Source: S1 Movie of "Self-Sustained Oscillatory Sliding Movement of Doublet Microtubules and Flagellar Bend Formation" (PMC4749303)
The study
The author strips bull spermatozoa of their plasma membrane and the mitochondrial sheath of the midpiece with Triton X-100 and dithiothreitol, then adds ATP to activate sliding between the doublet microtubules of the flagellum. The aim is to relate this sliding to flagellar bending.

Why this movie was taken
It is a basic example of one bull sperm model in ATP solution. In such models, fibers made of doublet microtubules bound to outer dense fibers can come out of the flagellum and form loops at the midpiece. The view is a single phase-contrast panel (100x objective) with no fluorescent marker. The matching figure used about 10^-9 M free calcium, probably the same here. Images were captured at 60 per second, but the time between the movie's frames is not given; no clock or scale bar is visible in the frames supplied.

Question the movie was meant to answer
How do the fibers at the midpiece behave over time in ATP, and does the shape of the rest of the flagellum change along with them?

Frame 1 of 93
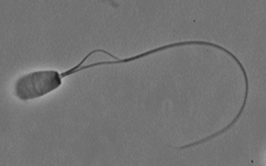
This is a demembranated bull sperm: a head, a connecting piece, and a flagellum whose 9+2 axoneme has an outer dense fiber bound to each doublet. In intact sperm, dynein arms on one doublet use ATP to walk toward the base of its neighbour, so the doublets slide. Attachments at the base and along the shaft limit that sliding and convert it into bending, and switching activity between opposite sides makes the tail beat. Here the membrane and midpiece mitochondrial sheath have been removed, so midpiece fibers can buckle outward where they were once wrapped. The movie asks whether their sliding goes hand in hand with bending farther down.

The midpiece has already split. A thin fiber or small bundle arches away from the remaining shaft, yet stays joined to it near the neck and again where the tail abruptly thickens, probably the start of the principal piece, where the fibrous sheath still binds the fibers. Held at both ends, the arched fiber has more length than the gap it spans, as expected if sliding has pushed it headward, though loosening during extraction could contribute. The distal flagellum stays unsplit and holds one broad, hook-like bend, with the loop on its outer side. One frame cannot show whether either is moving.

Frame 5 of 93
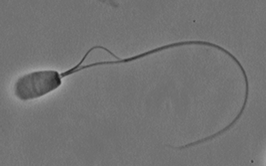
The looped fiber is sliding actively, with dynein the likely motor. Its arch rises steadily away from the shaft, growing roughly a quarter taller, while its attachments near the neck and at the start of the thick tail stay put. More fiber must therefore be entering the midpiece between two fixed points, which static loosening from extraction would not explain. The split does not visibly lengthen either, so peeling is unlikely to account for the growth.

The loop has pulled clear of its neighbours, so the push probably comes from dyneins in the still-bundled tail. There, arms on this fiber's doublet would walk baseward along the adjacent one and drive the fiber headward. Anchored at the neck, it can only buckle outward.

The distal hook keeps essentially the same shape so far. The free loop may be absorbing the slid length that an intact midpiece would resist, so this early sliding need not yet become bending.

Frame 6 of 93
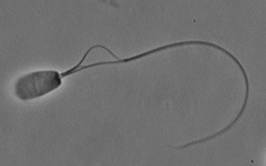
The fiber is still sliding headward, feeding a little more length into the midpiece. Its arch rises by about a twentieth of its height in this single step, the same amount per frame as before, while its attachments at the neck and at the start of the thick tail hold their places. The even pace suggests the push has neither paused nor surged. The arch stays smooth and the fork does not visibly lengthen, which still suits compression of a fiber held at both ends better than peeling.

The distal hook shows no clear change beyond slight differences near the tip. Any coupling between this sliding and bending is therefore not yet visible, perhaps because the free loop takes up such a small added length without loading the bound tail enough to reshape it.

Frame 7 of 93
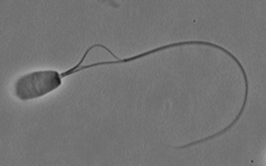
The fiber keeps sliding headward: its arch rises by another small, similar step in the same direction, with both attachments still fixed. The steady, smooth growth fits continued dynein-driven feeding of length into the midpiece, with no sign of slipping back.

The main hook of the bound tail shows no response that can be told from jitter. Its outermost part lies slightly closer to the head than one frame before, but by only a small fraction of the flagellum's thickness, and it has wavered by similar amounts in every earlier step. The one place that may be changing is the thin stretch just before the tip, which was nearly straight at the start and now seems to curve very slightly the opposite way to the hook. If real, a little of the shear between doublets could be reaching the flexible end, although tilt out of focus at the faint tip could look similar. Coupling needs this trend to continue.

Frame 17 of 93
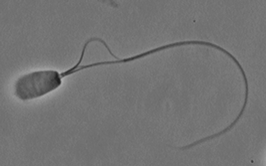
The fiber keeps sliding headward at a nearly even pace with no slip back, so its motors are probably engaged continuously rather than switching on and off. The loop now stands about a third higher above the shaft, while the neck, the fork and the start of the thick tail stay put. Its headward limb has steepened and its crest has moved slightly toward the head, as expected of a buckling fiber fed from the tail end and clamped at the neck. The crest is blurring, so the fiber may also be rising out of the focal plane.

The added length is perhaps a fifth of the head's length, probably over a micrometre for a bull sperm. In a narrow bound axoneme that much shear would mean a large bend, yet the main hook barely changes. Most of the sliding is therefore spent in the loop. The end segment does alter, though: the reverse curve near the tip deepens and its center shifts a little toward the head as the loop grows. That parallel makes a link to the sliding more plausible there, without showing its cause.

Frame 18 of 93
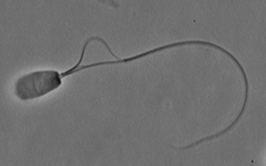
The fiber creeps a little farther headward. Its crest stands higher by only a few hundredths of the arch's height, less than the fiber's own thickness, while the neck, the fork and the start of the thick tail hold their places. The step matches those over the preceding frames, so it is the same slow rise without slipping back, which fits dyneins that stay engaged and keep the fiber under compression.

The main hook of the bound tail keeps its curvature. Near the tip, the faint reverse curve is still present and perhaps slightly clearer, so it is less likely to have been a momentary flicker. It could reflect a little shear reaching the thin end, where the flagellum is most flexible, but a small change in tilt or focus would look similar. The loop still seems to take up nearly all of the sliding, and coupling to bending remains unproven.

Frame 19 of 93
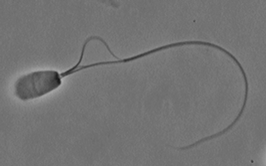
The looped fiber is still sliding headward. Its crest rises by a small fraction of the fiber's own thickness, about as much as in the step before, and its headward limb moves a trace closer to the head. The motion is slow but does not pause, and the fiber has not slipped back, so engaged dyneins probably still push it against the neck. The head outline, neck and start of the thick tail stay put, which makes rolling or drift of the whole cell an unlikely source of the growth.

Near the neck, a faint strand bridges the looped fiber and the straighter shaft in both frames. It may be a separate thin fiber or residual material linking them, and it shows no sign of being torn by the loop's rise.

The bound tail keeps its hook, and the reverse curve near the tip persists with no resolvable change, so this step adds no evidence for coupling.

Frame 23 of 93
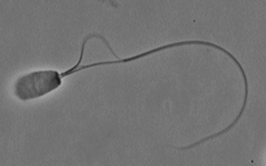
The looped fiber is still sliding headward. Over this interval the arch gains a little under a tenth in height, rising in small, similar steps in one direction with no slip back, while the neck and the start of the thick tail hold their places. Dyneins in the bound tail therefore probably keep pushing without a reversing phase like that of a beat.

The crest fades while the head and lower limbs stay sharp, so the fiber is probably also buckling out of the focal plane. If so, the visible height underestimates how much length has slid in. The faint strand near the neck persists.

The bound tail keeps its broad hook, which shifts by less than its own thickness. The reverse curve near the tip looks slightly smoother rather than deeper, but its center again lies a trace closer to the head, continuing its earlier shift. The loop continues to grow without a matching bend in the main hook, so the sliding is apparently still being absorbed mainly at the midpiece.

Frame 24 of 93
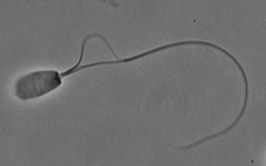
The looped fiber continues its slow headward slide. Its crest rises by about a fiftieth of the arch's height, well within the fiber's thickness but in line with the small, regular steps before it, and both limbs keep their shape. It has not slipped back, so attached dyneins probably still hold it in compression against the neck.

The bound tail wavers slightly. The start of the thick tail does not move. The shoulder of the hook lies a trace farther inward and the stretch before the tip a trace farther outward, both by a small fraction of the flagellum's thickness. Shifts of this size have come and gone from frame to frame, so passive jitter is more likely than a bend driven by doublet sliding. The reverse curve near the tip persists without a clear change. The loop grows while the main hook holds its form, which again suggests that the slid length is stored at the midpiece.

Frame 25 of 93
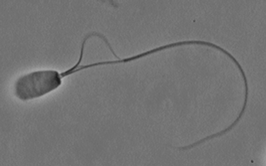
The looped fiber has slid a trace farther headward. Its crest is slightly higher and nearer the head, by less than the fiber's own thickness, while the head, neck and start of the thick tail stay put. The step is small but matches the same one-way rise without slipping back, as expected if dyneins in the bound tail keep the fiber compressed against the neck.

The main hook stays almost where it was one frame before, with its shoulder and far side still displaced by only a small fraction of the flagellum's thickness. It neither clearly tightens nor opens, so its small wavering still looks like passive jitter rather than bending driven by sliding. The reverse curve near the tip remains, although the very end is fainter, perhaps tilting out of focus. A net rise in the loop beside a bound tail that merely wavers still suggests that the loop absorbs most of the sliding.

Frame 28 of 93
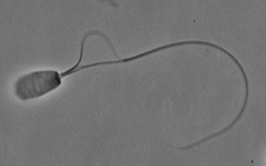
The looped fiber is still sliding headward, and over these few frames the gain is clear enough to stand on its own. Its crest climbs by roughly a twentieth of the arch's height, while the neck, the fork and the start of the thick tail stay fixed. The headward limb barely moves. The tailward limb bulges outward and steepens instead, as expected if dyneins in the bound tail push new length in at the fork and the fiber, held at the neck, bows more on that side. The crest is also fainter, so some of the length may be going out of the focal plane.

The bound tail keeps its main hook, which wavers by less than its own thickness. Near the tip, the reverse curve is slightly straighter. It has softened before and returned, so this is not yet a trend. The loop's growth still has no matching bend, which suggests most of the sliding remains stored at the midpiece.

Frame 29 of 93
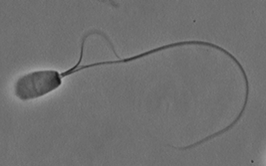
The looped fiber has probably slid a trace farther headward. Its crest is slightly higher and its tailward limb may bow out a little more, both by well under the fiber's own thickness, while the neck, the fork and the start of the thick tail stay fixed. This continues the rise and tailward bulging seen over the last interval, which fits dyneins in the bound tail still feeding length in at the fork. The headward limb and the faint strand near the neck are unchanged.

The bound tail keeps its broad hook. The extreme end is easier to see again and curls slightly at the tip, in the same sense as the hook, but the stretch just before it stays as straight as it had become by frame 28. The reverse curve there therefore does not return, so its softening was probably not just flicker. Neither this straightening nor the curl at the flexible tip shows by itself that the loop's sliding is bending the tail.

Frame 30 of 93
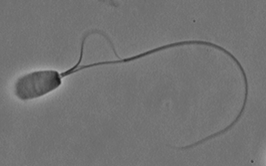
The looped fiber is still sliding headward. Its crest rises by a few hundredths of the arch's height, a step typical of the slow rise so far, while the neck, the lower limbs and the fork keep their places. The fiber has not slipped back, so attached dyneins probably still push it against the neck.

The bound tail shows no clear response. The far side of the hook shifts by a small fraction of the flagellum's thickness while the head stays fixed. Small shifts of this kind have reversed before, so passive jitter remains the likelier reading; a change driven by doublet sliding would have to persist and build up. The curl at the very tip is fainter and flatter again, which fits flicker or tilt there rather than a developing bend, while the stretch before it stays nearly straight.

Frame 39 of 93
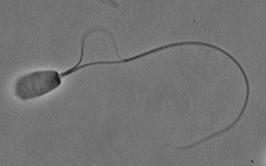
The looped fiber reaches its greatest extent and turns back within this interval. Its crest keeps climbing until about frame 37, gaining a little under a tenth in height as the tailward limb steepens and bulges. Dyneins in the bound tail have by then probably pushed in about three quarters of a head length since frame 1. The rise then stops, and by frame 39 the crest has dropped slightly while the neck and fork stay fixed, so the headward slide has ended.

The rest of the flagellum changes at the same moment. From about frame 37 the remaining shaft, nearly straight until then, bows toward the loop just behind the neck, and by frame 38 the faint strand there is no longer separate. One possibility is that the push on the looped fiber had kept the shaft under tension, and that the shaft slackened or became compressed when the push ended; release of a tether could also let it bow.

At frame 38 the hook flattens along its shoulder and bulges on its far side by about half a flagellar thickness, well beyond the usual jitter. By then the nearly straight stretch before the tip has also reached closer to the head. The close timing is the best sign so far that sliding and tail shape are linked, though it does not show which drives which.

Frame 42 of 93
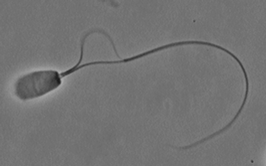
The looped fiber continues the slip back that began just before frame 39. The crest drops by roughly a twentieth of the arch's height and the tailward limb draws inward, while the neck and fork stay fixed. The crest also looks a little clearer; a tilt back into focus should make the loop look taller, so some fiber has probably returned tailward into the bound tail. Its length falls about as fast as it grew. Dyneins may be letting go so that the bent fiber recoils, or dyneins on the opposite side may be pulling it back. The shaft's bow behind the neck deepens slightly and persists.

Over the same frames the bound tail changes shape: the hook's shoulder bulges outward and its far side moves inward and straightens, each by most of a flagellar thickness. This goes past the shape held during the loop's growth, so it is more than recovery from the brief opposite change at frames 38–39. Curvature shifts headward as the loop begins to shrink, and the nearly straight stretch before the tip starts to move back tipward. The case that sliding and bending are linked is stronger, though one reversal cannot show which drives which.

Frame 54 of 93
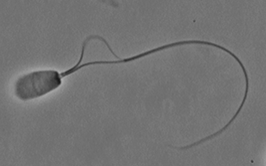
The looped fiber is now clearly sliding tailward, back into the bound tail. Its crest falls by about a fifth of the arch's height, almost evenly and without a pause. The tailward limb flattens toward the fork while the neck and fork stay fixed, so the earlier slip was the start of a sustained reversal. The fiber is drawn in about as fast as it was pushed out.

The compressed loop stores elastic energy, so release of the dyneins that pushed it out could let it recoil. The even pace suggests that recoil is restrained, perhaps by dyneins still attached, or that dyneins on the opposite side are driving the withdrawal. In a minimal complex of two microtubules and oppositely oriented dyneins, such motors are thought to take turns pulling each way (PMC9232216). The shaft's bow behind the neck hardly changes, so the frames show no clear opposing push there.

The bound tail completes a step in shape and then holds it. By about frame 45 the far side of the hook has moved inward by about a flagellar thickness from where it lay during the loop's growth, with the shoulder bulged outward, and neither goes back. The straighter stretch before the tip moves a little farther tipward. The hook thus changes mainly near the reversal rather than in proportion to the loop's retraction.

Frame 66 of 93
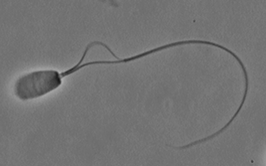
The looped fiber keeps sliding tailward into the bound tail. Its crest falls by about another quarter of the arch's height, at an even pace and with no pause, while the neck and fork stay fixed. The headward limb changes most, going from nearly upright to slanting as its crest shifts slightly tailward, as expected when a fiber clamped at the neck is drawn out through the fork. A lower arch holds less extra length per unit of height, so the even fall means that sliding itself is slowing gradually, by perhaps a fifth. That suits a bent fiber relaxing against drag or attached dyneins, but a pull by opposing dyneins is not excluded.

The shaft's bow behind the neck persists, so the withdrawal has not undone it. The main hook keeps the shape it took on near the reversal, with further shifts well under a flagellar thickness. The end of the tail changes more: the faint reverse curve moves tipward, away from the hook, while the bend ahead of it rounds. It traveled headward as the loop grew, so its return during retraction strengthens the case for a link between sliding and distal curvature, although the main hook does not track the loop here.

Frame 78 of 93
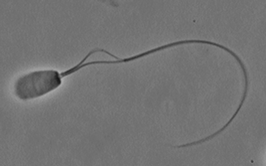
The looped fiber keeps sliding tailward into the bound tail. Its crest falls by more than a third of the arch's height, without a pause, while the neck and fork stay fixed. Both limbs flatten. Since a shallower arch holds disproportionately little extra length, probably over half of what remained has been withdrawn. The fiber stays smoothly curved as it shrinks, which fits bent-fiber recoil restrained by attached dyneins or drag, though active pulling by opposing dyneins remains possible. The shaft's bow behind the neck persists, so it is not simply undone as the loop empties.

The distal tail now changes more convincingly. The bend before the tip and the reverse curve beyond it gradually smooth into one arc, continuing the rounding seen since frame 54. Since that reverse curve appeared as the loop grew, its loss during retraction suggests that sliding and distal curvature are linked, although tilt may contribute at the faint end. The broad hook keeps its new shape and drifts only a trace farther in the same direction, so gradual change accompanies the loop mainly in the flexible distal part.

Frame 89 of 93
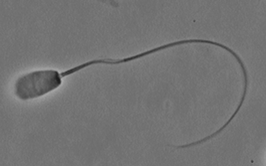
The looped fiber completes its return, rejoining the shaft from the neck outward so that the midpiece becomes a nearly single bundle. The arch shrinks steadily while the joined stretch lengthens tailward, then the remaining gap closes quickly at the end, leaving only a faint separation just before the fork. A low arch holds little extra length, so this last closure needs little sliding. Neighbouring fibers probably zip together by adhesion or renewed dynein contacts, as the last slack goes.

The shaft also changes as the gap closes. Its bow has lasted through the retraction, but in the last few frames the shaft straightens behind the neck, the bow moves tailward, and a shallow dip forms before the fork. The fiber and shaft therefore move toward each other, and they may now bend as one bundle.

The hook's far side shifts headward by less than a flagellar thickness, and the smooth distal arc persists. In this interval the clear change of shape is inside the midpiece, while the main hook simply keeps the form it took on earlier.

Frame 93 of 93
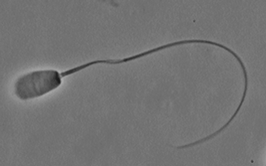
The rejoined fiber is settling the last of its slack against the shaft. The small separation before the fork narrows and shortens as the joined stretch extends a little farther tailward, but a faint split remains. So little extra length is left that this needs almost no sliding, and adhesion or renewed contacts between neighbouring doublets probably finish the closure. The shaft keeps its bend and shallow dip, with the bend's crest moving slightly tailward along with the zipping.

The bound tail keeps its hook and smooth distal arc. The far side wavers by less than a flagellar thickness without a clear trend.

Over the whole movie, the fiber slid headward into a loop and then back, which shows that midpiece sliding is reversible. The main hook held nearly one shape while the loop grew, then switched within a few frames of the reversal to another shape, shifted by about a flagellar thickness, that it still keeps. The distal reverse curve moved headward with the loop's growth and back tipward with its retraction. The flagellum's shape thus changes with the sliding, modestly and not in proportion to it; cause and effect remain open, and a new push outward is not seen before the movie ends.

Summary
In a flagellum, dyneins use ATP to slide doublet microtubules, and attachments at the base and along the shaft convert sliding into bending. In this stripped bull sperm, a midpiece fiber that is no longer wrapped can instead buckle outward. At frame 1 it already arched between the neck and the thick tail. From frame 1 to about frame 37 the arch grew steadily at fixed attachments, so more fiber entered the midpiece, about three quarters of a head length in projection, probably pushed headward by dyneins in the still-bound tail. At about frames 37–39 the rise stopped and turned into a slip back, and within the same few frames the remaining shaft bowed behind the neck and the hook began to change shape. The fiber then withdrew without a pause through frame 78, at first about as fast as it had come out and later somewhat more slowly. By frame 89 it had largely rejoined the shaft from the neck outward, and at frame 93 only a small split and a shaft bend remained. Elastic recoil or opposing dyneins could drive the return. The movie gives no real times.

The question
The movie answers this mostly. The fiber's behavior is clear: it slides out (frames 1–37), turns back (37–39), withdraws (39–78) and rejoins the shaft (78–93), one slow excursion with no second outward push seen. The rest of the flagellum does change along with it, modestly and in three ways. The shaft bows as the loop turns back and is still bent at frame 93. The main hook keeps nearly one shape during growth, twitches at frame 38, and by about frame 45 has switched to another: shoulder outward, far side inward by about a flagellar thickness. It keeps that shape and drifts a little farther the same way. The distal reverse curve moves headward and then straightens while the loop grows, moves back tipward during retraction and is gone by frame 78. Sliding and bending are therefore closely timed, but the bend changes are small beside the sliding, and one cell with a fading tip cannot show which drives which.

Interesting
1. The loop's reversal, the shaft's bow and the hook's switch fall within a few frames of each other. The dyneins that pushed the fiber may stop or be opposed, which would both reshape the bound tail and relieve tension that had kept the shaft straight; failure of a tether at the neck is an alternative. Confidence is high in the timing and low in the cause. Analyzing every frame around reversal in many cells would show which change comes first.

2. Withdrawal is smooth, starts about as fast as the outward slide and slows by perhaps a quarter, rather than snapping. This suggests recoil restrained by attached dyneins or drag, or a pull by opposing motors. In a minimal complex of two microtubules, oppositely oriented dyneins drove back-and-forth motion, with return strokes slower than simple detachment (PMC9232216). Confidence is moderate that withdrawal is restrained or driven, low about which. Cutting the loop by laser, or adding vanadate or removing ATP during withdrawal, would help separate recoil from active pulling.

3. The fibers zip together from the neck, leaving the shaft bent. Separated doublets may regain contacts and share bending, or simply stick. The zipping is clear; its cause is uncertain. Electron microscopy of rejoined midpieces, and repeated loop cycles with dynein inhibited after rejoining, could show whether the contacts are functional.

